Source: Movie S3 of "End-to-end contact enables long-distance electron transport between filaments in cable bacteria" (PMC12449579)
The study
The authors put sediment rich in freshwater cable bacteria (long, multicellular, gliding filaments; Candidatus Electronema) in one chamber of a glass microchamber slide and air in the other, 5 mm apart. They film living filaments in the thin water layer between the chambers, over 30 days of dark incubation, to look for interactions between separate filaments.

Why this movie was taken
It is one of the roughly two-hour daily recordings of filament behaviour. It is a single-panel optical microscope time-lapse of unstained, untreated filaments; no fluorescent marker is used and the orange-brown colour reports nothing. Hue, saturation and contrast could be adjusted for clarity. Printed arrows mark the sulfide (sediment) side, left, and the oxygen (air) side, right. Three filaments are called CB-1, CB-2 and CB-3; small arrows and text are added by the authors. Scale bar 50 µm. The movie covers about an hour; frame interval, incubation day and objective for this clip are not stated.

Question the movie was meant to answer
How do individual filaments move over time, and how do they behave relative to one another?

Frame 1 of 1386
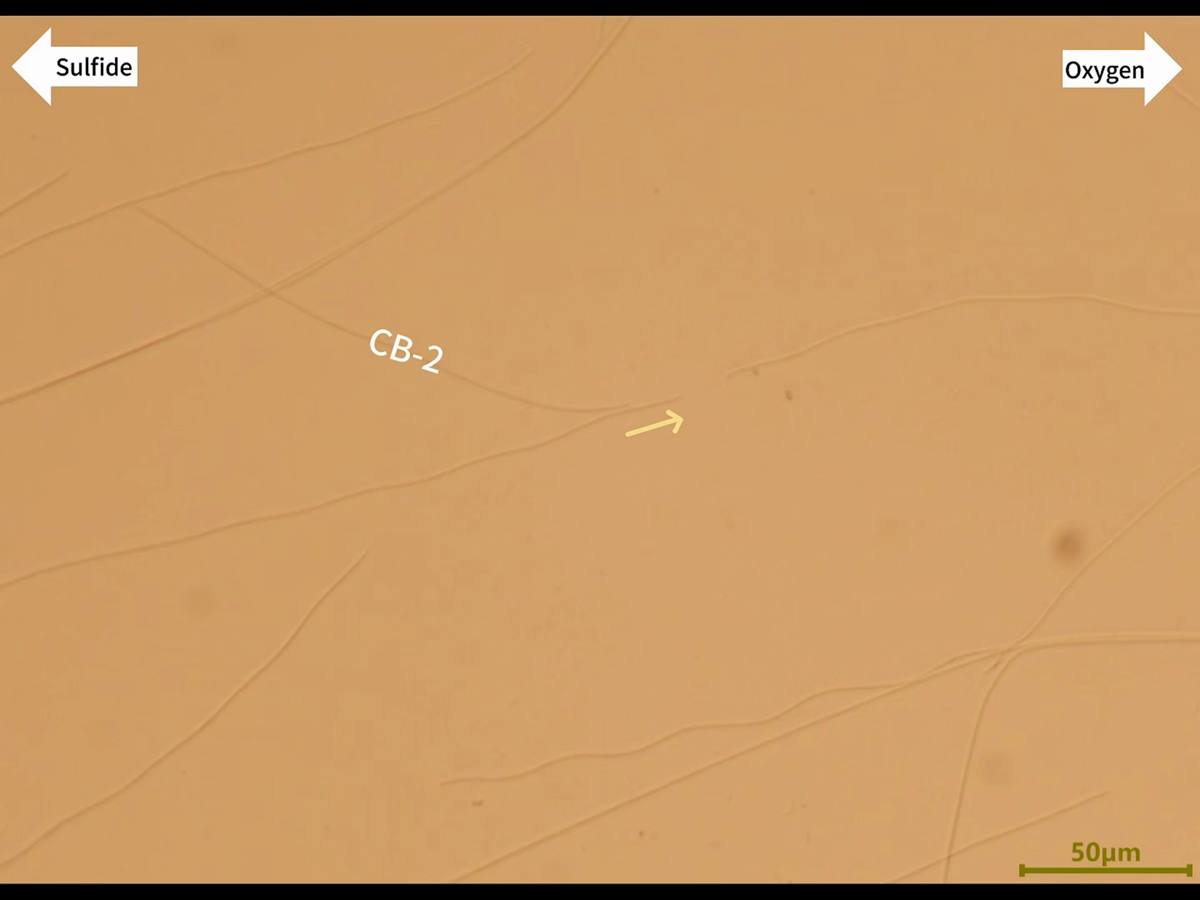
Each thread is a cable bacterium, a single file of cells sharing one outer envelope. In other work, conductive fibres running lengthwise in that envelope carry electrons from cells oxidising sulfide to cells reducing oxygen, so one filament can couple two chemicals that lie apart. That arrangement requires a filament to span both zones, or to shuttle between them. Cable bacteria have no known flagella and move by gliding, probably driven by secreted polysaccharide, and they can reverse. The thin water layer between sediment and air lets the authors ask whether filaments simply pass each other or change their behaviour on meeting.

At the start, the filaments are well spread and many run obliquely along the sulfide–oxygen axis, which fits orientation to the gradient but does not prove it. Several cross, and some lie side by side toward the oxygen side. CB-2 is roughly 160 µm long, with its sulfide-facing end just short of a neighbour. Its oxygen-facing end lies along a filament coming from the sulfide side, whose tip leads CB-2's by about 15 µm. Another 15 µm or so ahead, across open water, lies the free end of a third filament. The authors' arrow suggests travel toward oxygen, but one frame cannot show motion, and contact here could be only overlap.

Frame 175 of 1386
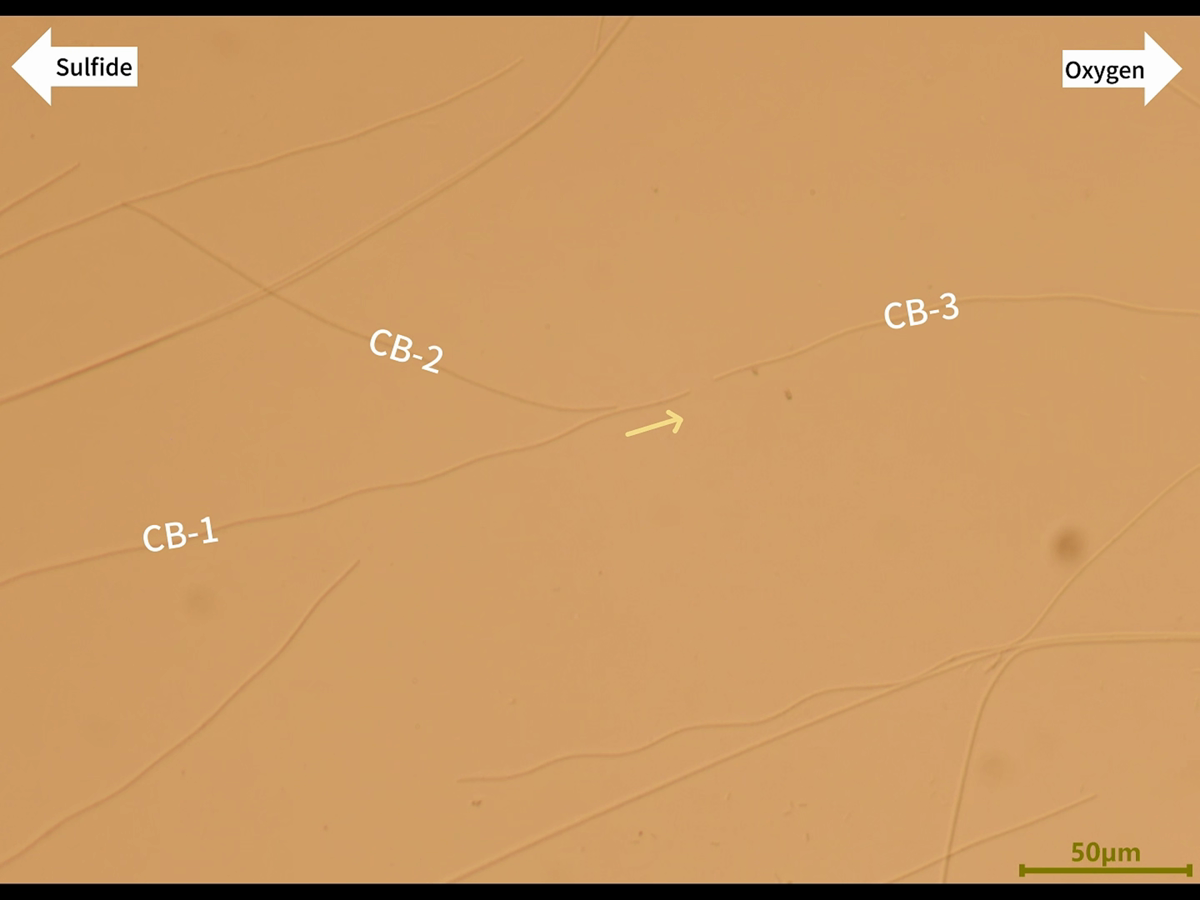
The filaments are gliding independently, and CB-1 has reversed to close on CB-3. CB-1's tip first withdraws about 5 µm toward sulfide, turns at around frame 100, then glides about 8 µm toward oxygen, so its net advance of 3 µm hides a change of direction. It turns with about 15 µm of open water ahead of it. CB-3's free end meanwhile comes steadily about 4 µm toward sulfide, and the open water halves to 7–8 µm. CB-2 slides the other way: its oxygen-facing end shifts about 4 µm toward sulfide while its far tip reaches a neighbouring filament and comes to lie on it, so CB-2 moves as a unit and its overlap with CB-1 shrinks.

Other filaments also move in both directions while specks between them stay put, which argues against water flow and for each filament's own motility. If these frames are spread evenly at an hour per clip, CB-1 runs at about 1 µm/min before turning and 2–3 µm/min after. Whether CB-1 and CB-3 sense each other, or simply share a path, cannot yet be told.

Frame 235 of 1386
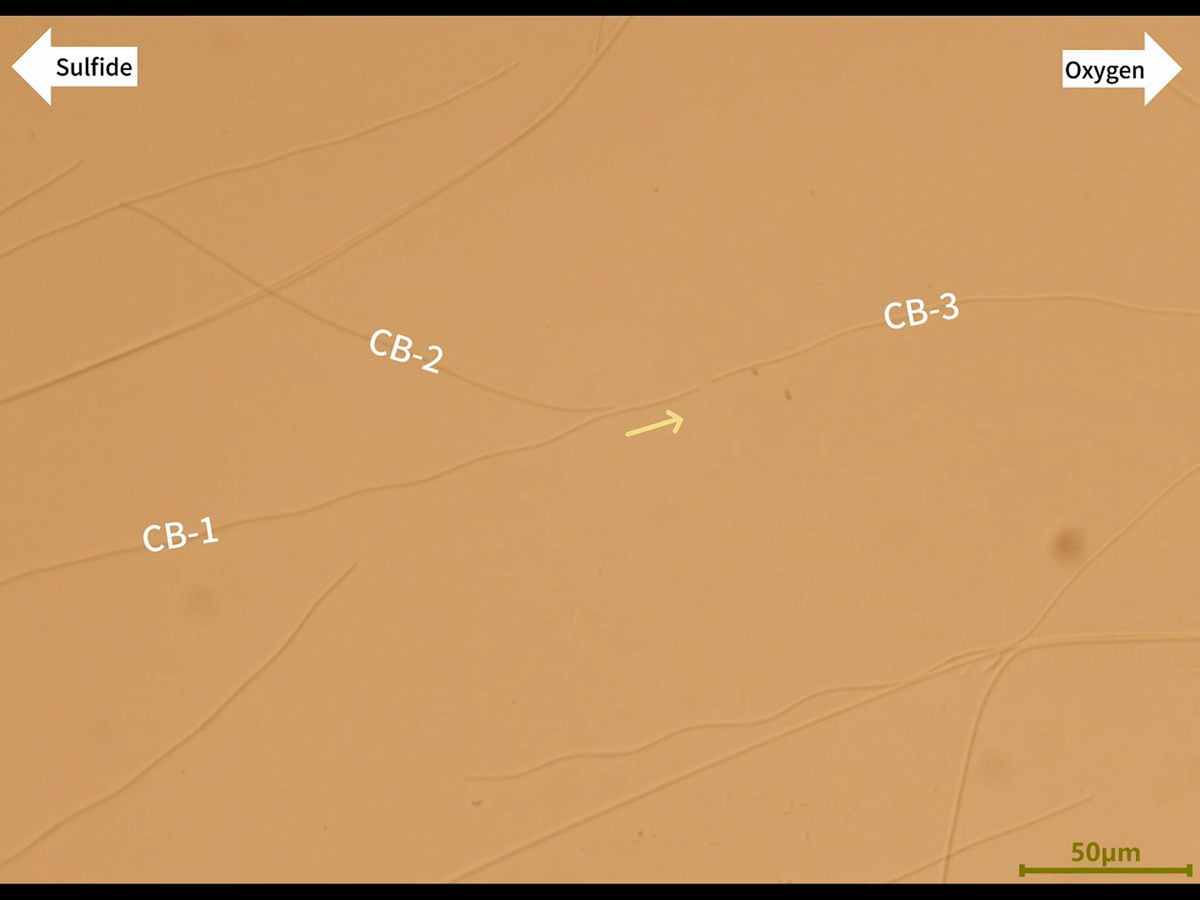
CB-1 now does most of the closing. Its tip glides roughly 3 µm farther toward oxygen, while CB-3's free end shifts by about 1 µm at most, leaving only about 3–4 µm between them. A sliver of open water still separates the tips, so they have not clearly touched. With the frame spacing used before, CB-1 averages about 1 µm/min, less than half its pace just after it turned, so it slows as the gap narrows.

CB-1 stays lined up with CB-3's end. That could reflect sensing of the other filament or its slime, but an existing trail or simple straight gliding would look the same.

CB-2 has almost stopped, its oxygen-facing end shifting toward sulfide by less than 1 µm while its other end rests on the neighbour it reached. Its overlap with CB-1 is therefore not holding the two filaments together. Other free ends creep 1–2 µm in opposite directions while nearby specks stay still, further supporting independent gliding.

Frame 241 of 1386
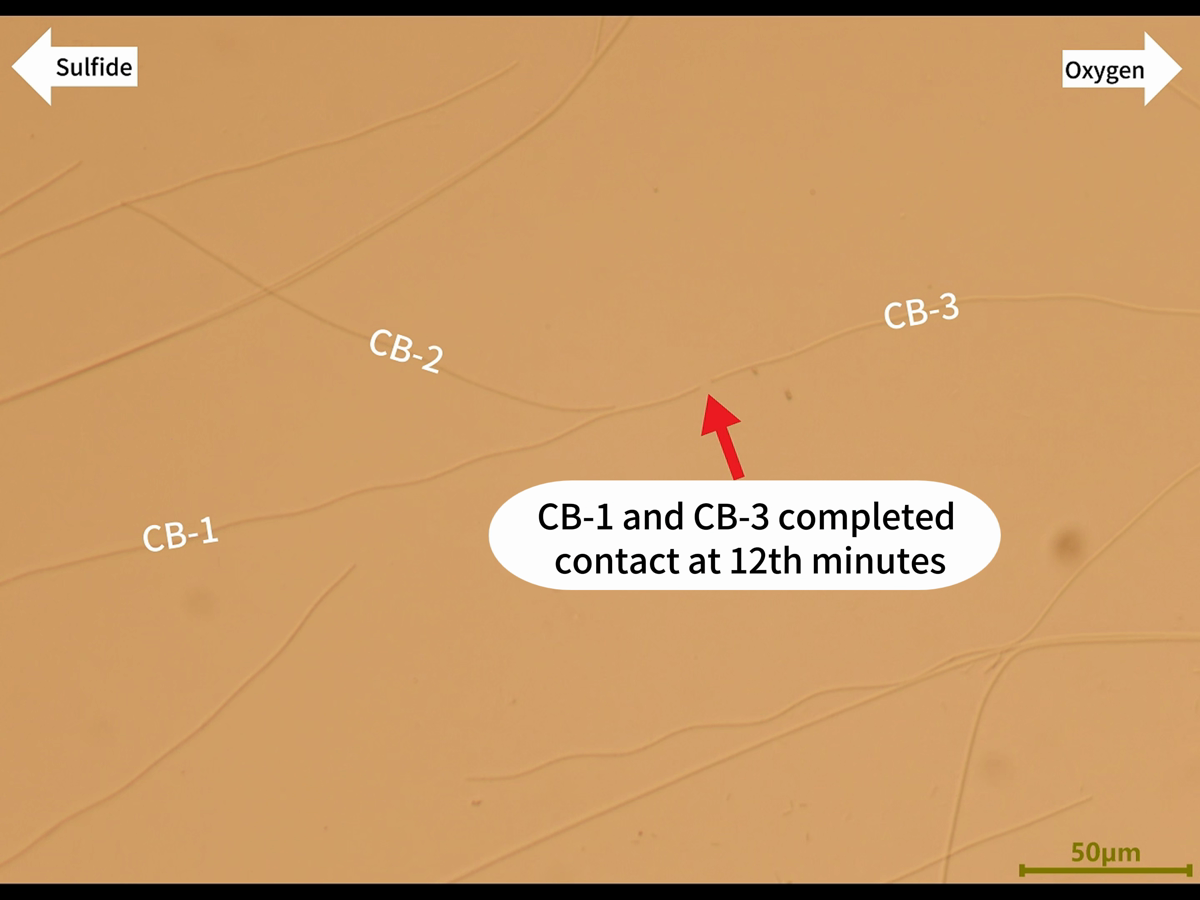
CB-1 and CB-3 are now almost end to end, and the authors mark this as contact completed at the 12th minute. A narrow strip of clear water, roughly 3 µm wide, still seems to separate the tips, so I cannot confirm that the cells touch. Their end cells could be too faint or out of focus to see, or slime invisible without stain could bridge the gap. The caption may also simply appear slightly ahead of the event.

The filaments barely move otherwise, which fits the timing: if the 12th minute falls here and frames are evenly spaced, this interval lasts only about 18 s. At CB-1's earlier pace it would glide no more than about 0.3 µm, too little to resolve.

If the ends do join, a conductive link from the sulfide side toward oxygen is conceivable, but meeting tips alone would not show that electrons pass. Whether the pair stays together or slides past should tell us more.

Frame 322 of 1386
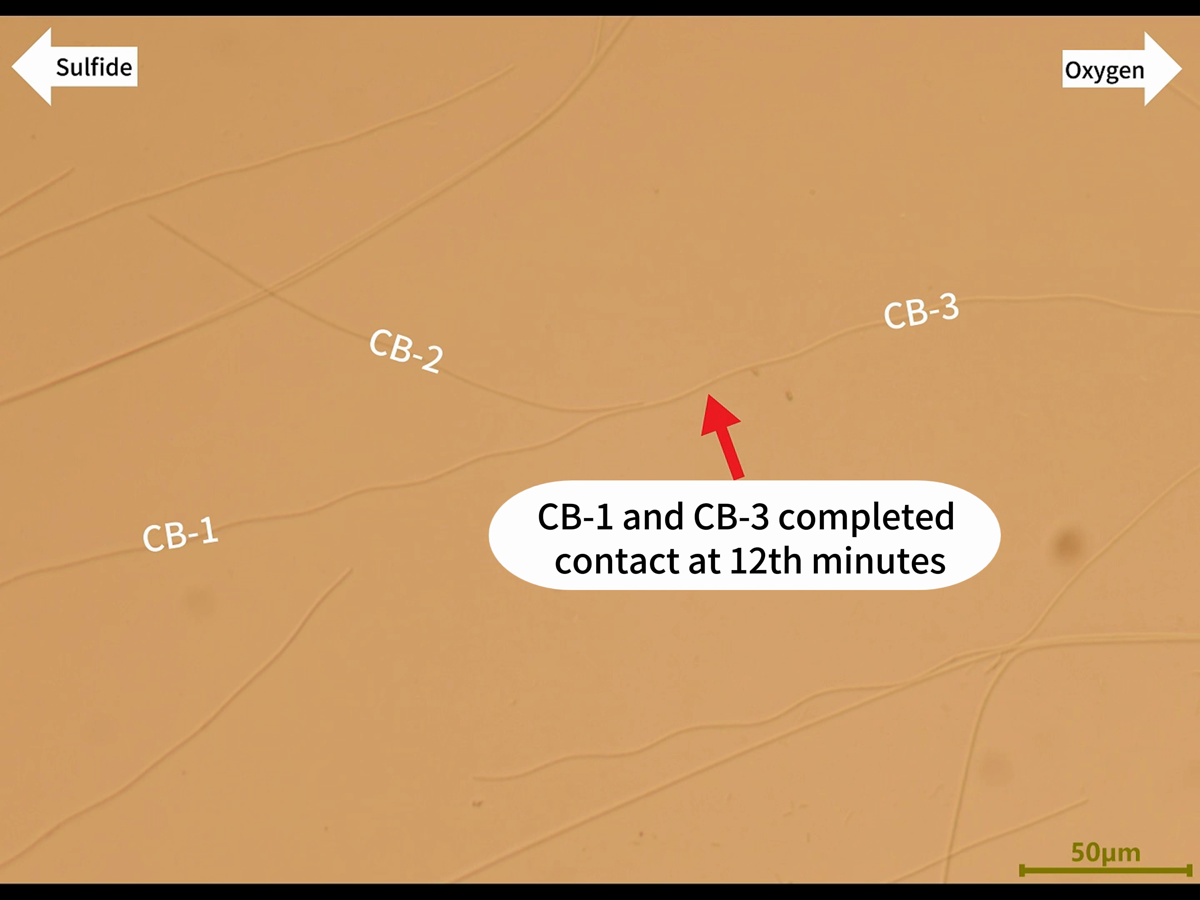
CB-1 and CB-3 have met: the water between them closes at about frame 270 and they form a continuous line, their ends joined or just overlapping. With even frame spacing that is close to 12 min, the minute the authors give, so their caption simply appeared ahead of the event. The junction then edges about 2 µm toward oxygen, so CB-1 keeps gliding forward while CB-3's end seems to give way. Neither tip has obviously slid past the other, and the image cannot show whether their envelopes, or any conductive fibres, connect.

CB-2 has reversed. After drifting toward sulfide, the whole filament glides about 8 µm toward oxygen and its overlap with CB-1 lengthens again. It starts slowly, spurts nearly 4 µm around frames 270–283, then settles, averaging about 2 µm/min.

The reversal begins before CB-1 and CB-3 visibly touch, so their contact did not start it, but the spurt coincides with that contact. The spurt also coincides with CB-2's sulfide-facing tip coming off the neighbour on which it had rested. Release from that neighbour, a chemical cue or a spontaneous change could explain it. Other free ends still move both ways, again arguing against flow.

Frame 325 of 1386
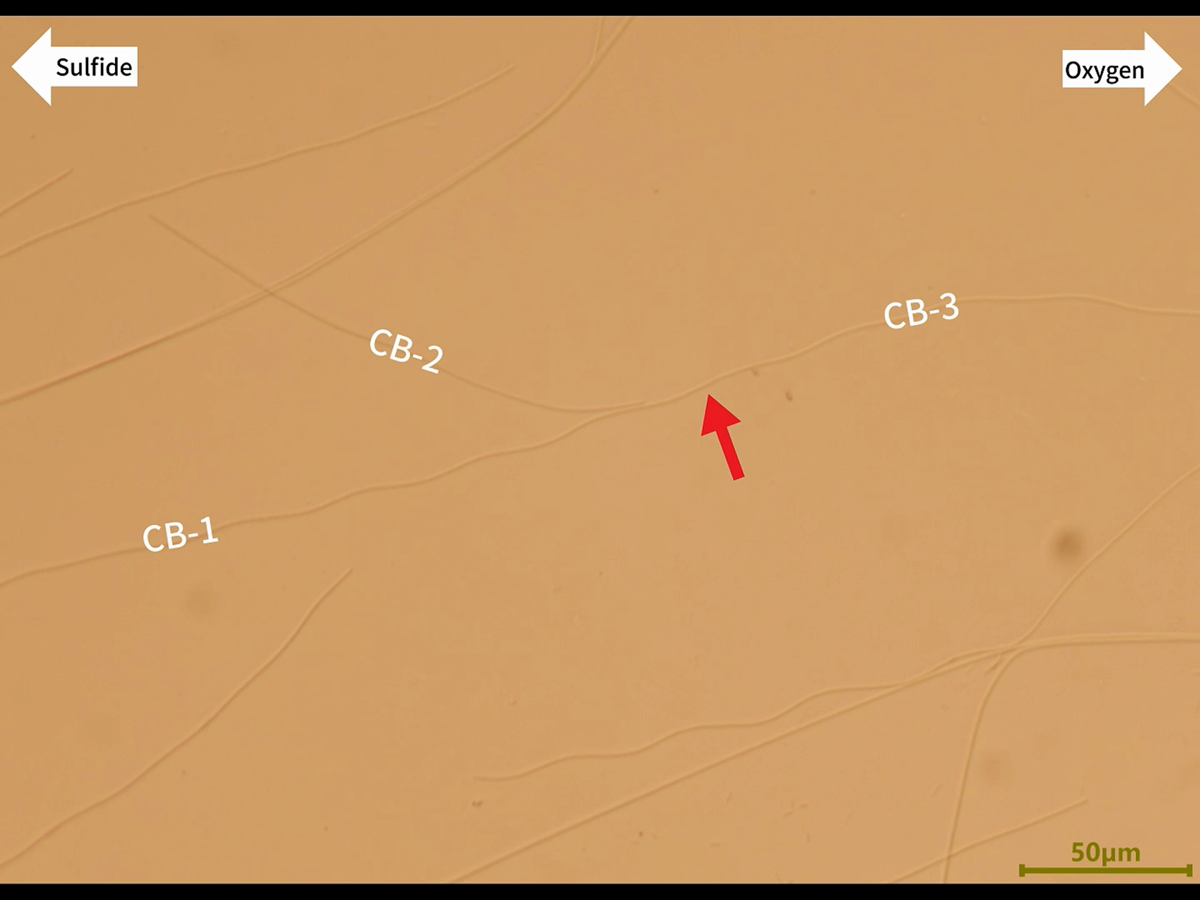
CB-1 and CB-3 stay joined end to end or slightly overlapping, with no clear water gap reopening and neither tip visibly sliding past the other. The interval is only three frames, or about 8 s if frames are evenly spaced over an hour, so this shows just that the contact has not immediately come apart. It is too short to tell adhesion through envelope or slime from two tips resting against each other.

CB-2's two ends may have edged less than 1 µm toward oxygen, in keeping with its reversal, but a shift that small is at the limit of measurement. The other filaments hold their positions. With the caption gone, the water beside the junction is clear of other filaments, so no additional filament is seen there that might be bridging CB-1 and CB-3. Whether CB-3's end keeps giving way as CB-1 advances, and whether the two stay together when either turns back, would be better tests of a mechanical link.

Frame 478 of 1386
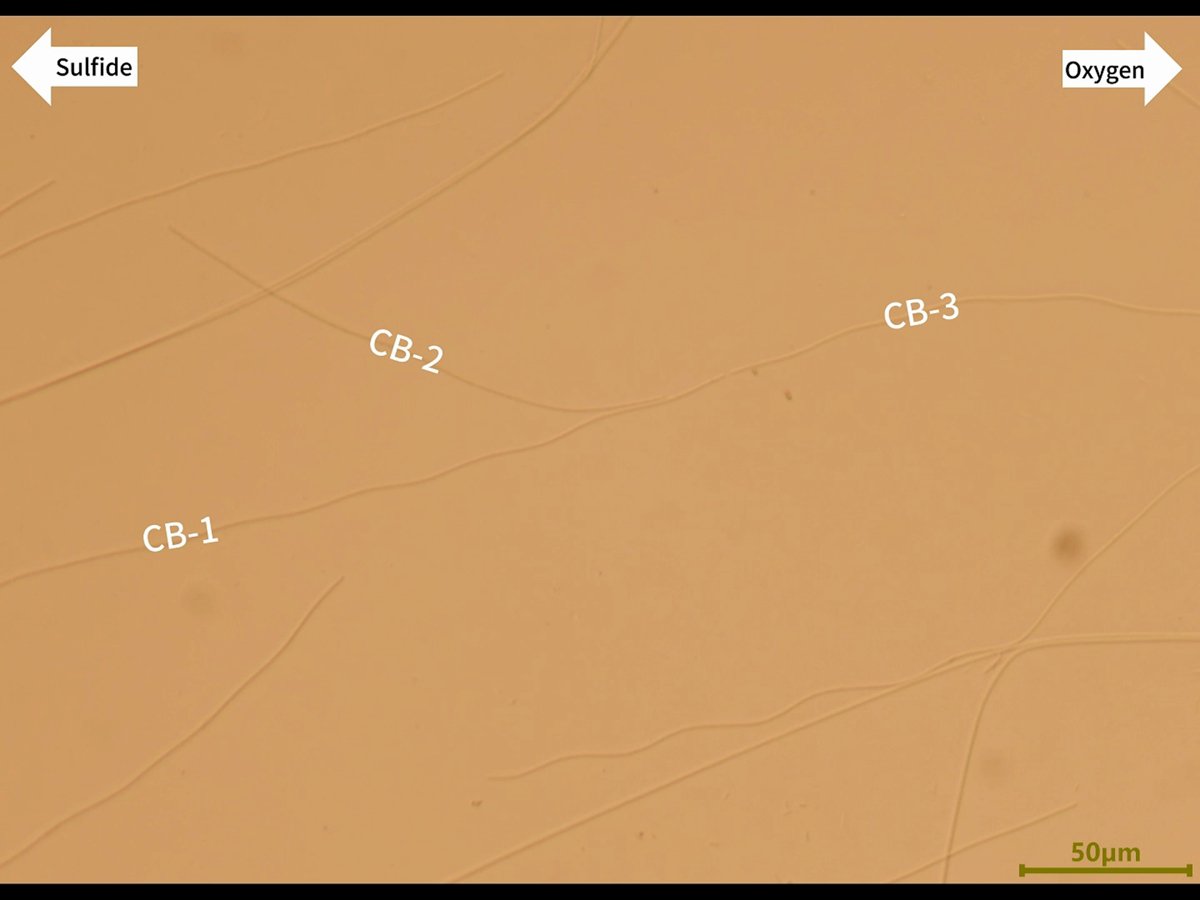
CB-1 and CB-3 stay in contact through most of this interval and move together, then begin to part at its end. Their junction slides about 4 µm farther toward oxygen, so CB-1's tip advances while CB-3's end withdraws at the same pace. CB-1 may be pushing CB-3, or the two may be lightly stuck by slime. They could also be gliding independently in step, because their far ends are out of view. A break appears at about frame 470, roughly 20 min with even frame spacing, and is now about 2 µm wide, so the contact lasted about 8–9 min and did not fuse the filaments.

CB-2 keeps gliding toward oxygen alongside CB-1, both ends shifting about 6–7 µm, so it still moves as a unit along its own curved path. Its pace is fairly steady at about 1 µm/min, slower than just after the reversal. The lengthening overlap probably reflects CB-2 following CB-1's surface or slime, but does not show attraction to the junction.

Elsewhere, several free ends retreat 3–7 µm toward sulfide while another withdraws about 4 µm toward oxygen, so movement is not coordinated across the group.

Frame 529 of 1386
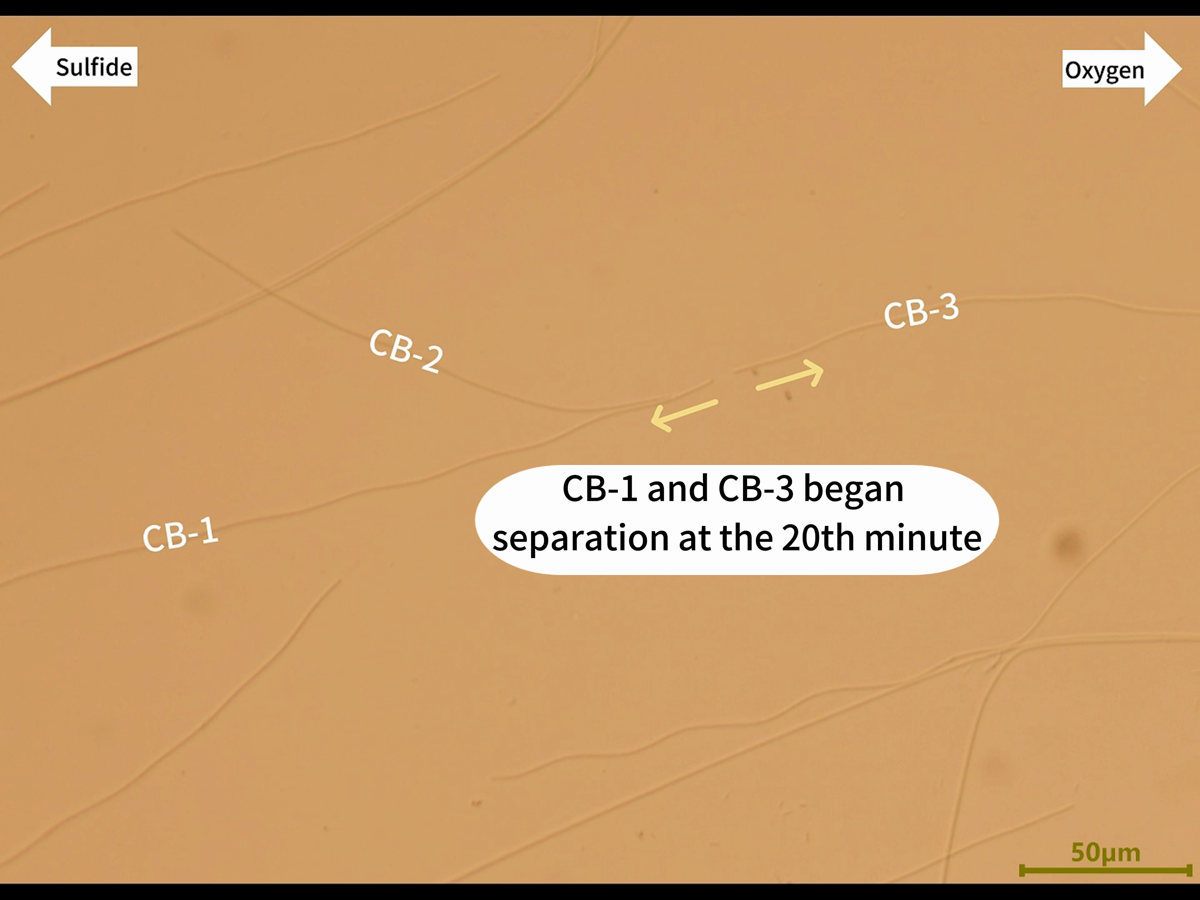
CB-1 and CB-3 draw apart, widening the break between them from about 2 to 6 µm of clear water, so their contact was reversible and not a lasting fusion. CB-1 does most of it: it has reversed, and its tip withdraws about 3 µm toward sulfide. CB-3's end goes on toward oxygen by only about 1 µm, continuing the direction in which the joined ends had been moving. The gap widens fairly steadily. The authors' captions put the contact at about 8 minutes.

CB-3 did not follow CB-1 back, and no stretched or trailing strand is visible. Any slime bond was therefore weak enough for gliding to break, and CB-1 may have pushed CB-3 but did not pull it. Whether electrons crossed during contact remains unknown.

CB-2's sulfide-facing end advances another 1–2 µm toward oxygen, carrying on its approach alongside CB-1. CB-2's leading tip still lies about 12 µm behind CB-1's, so it does not appear to have physically pried the pair apart. A spontaneous reversal or a chemical cue could explain the separation.

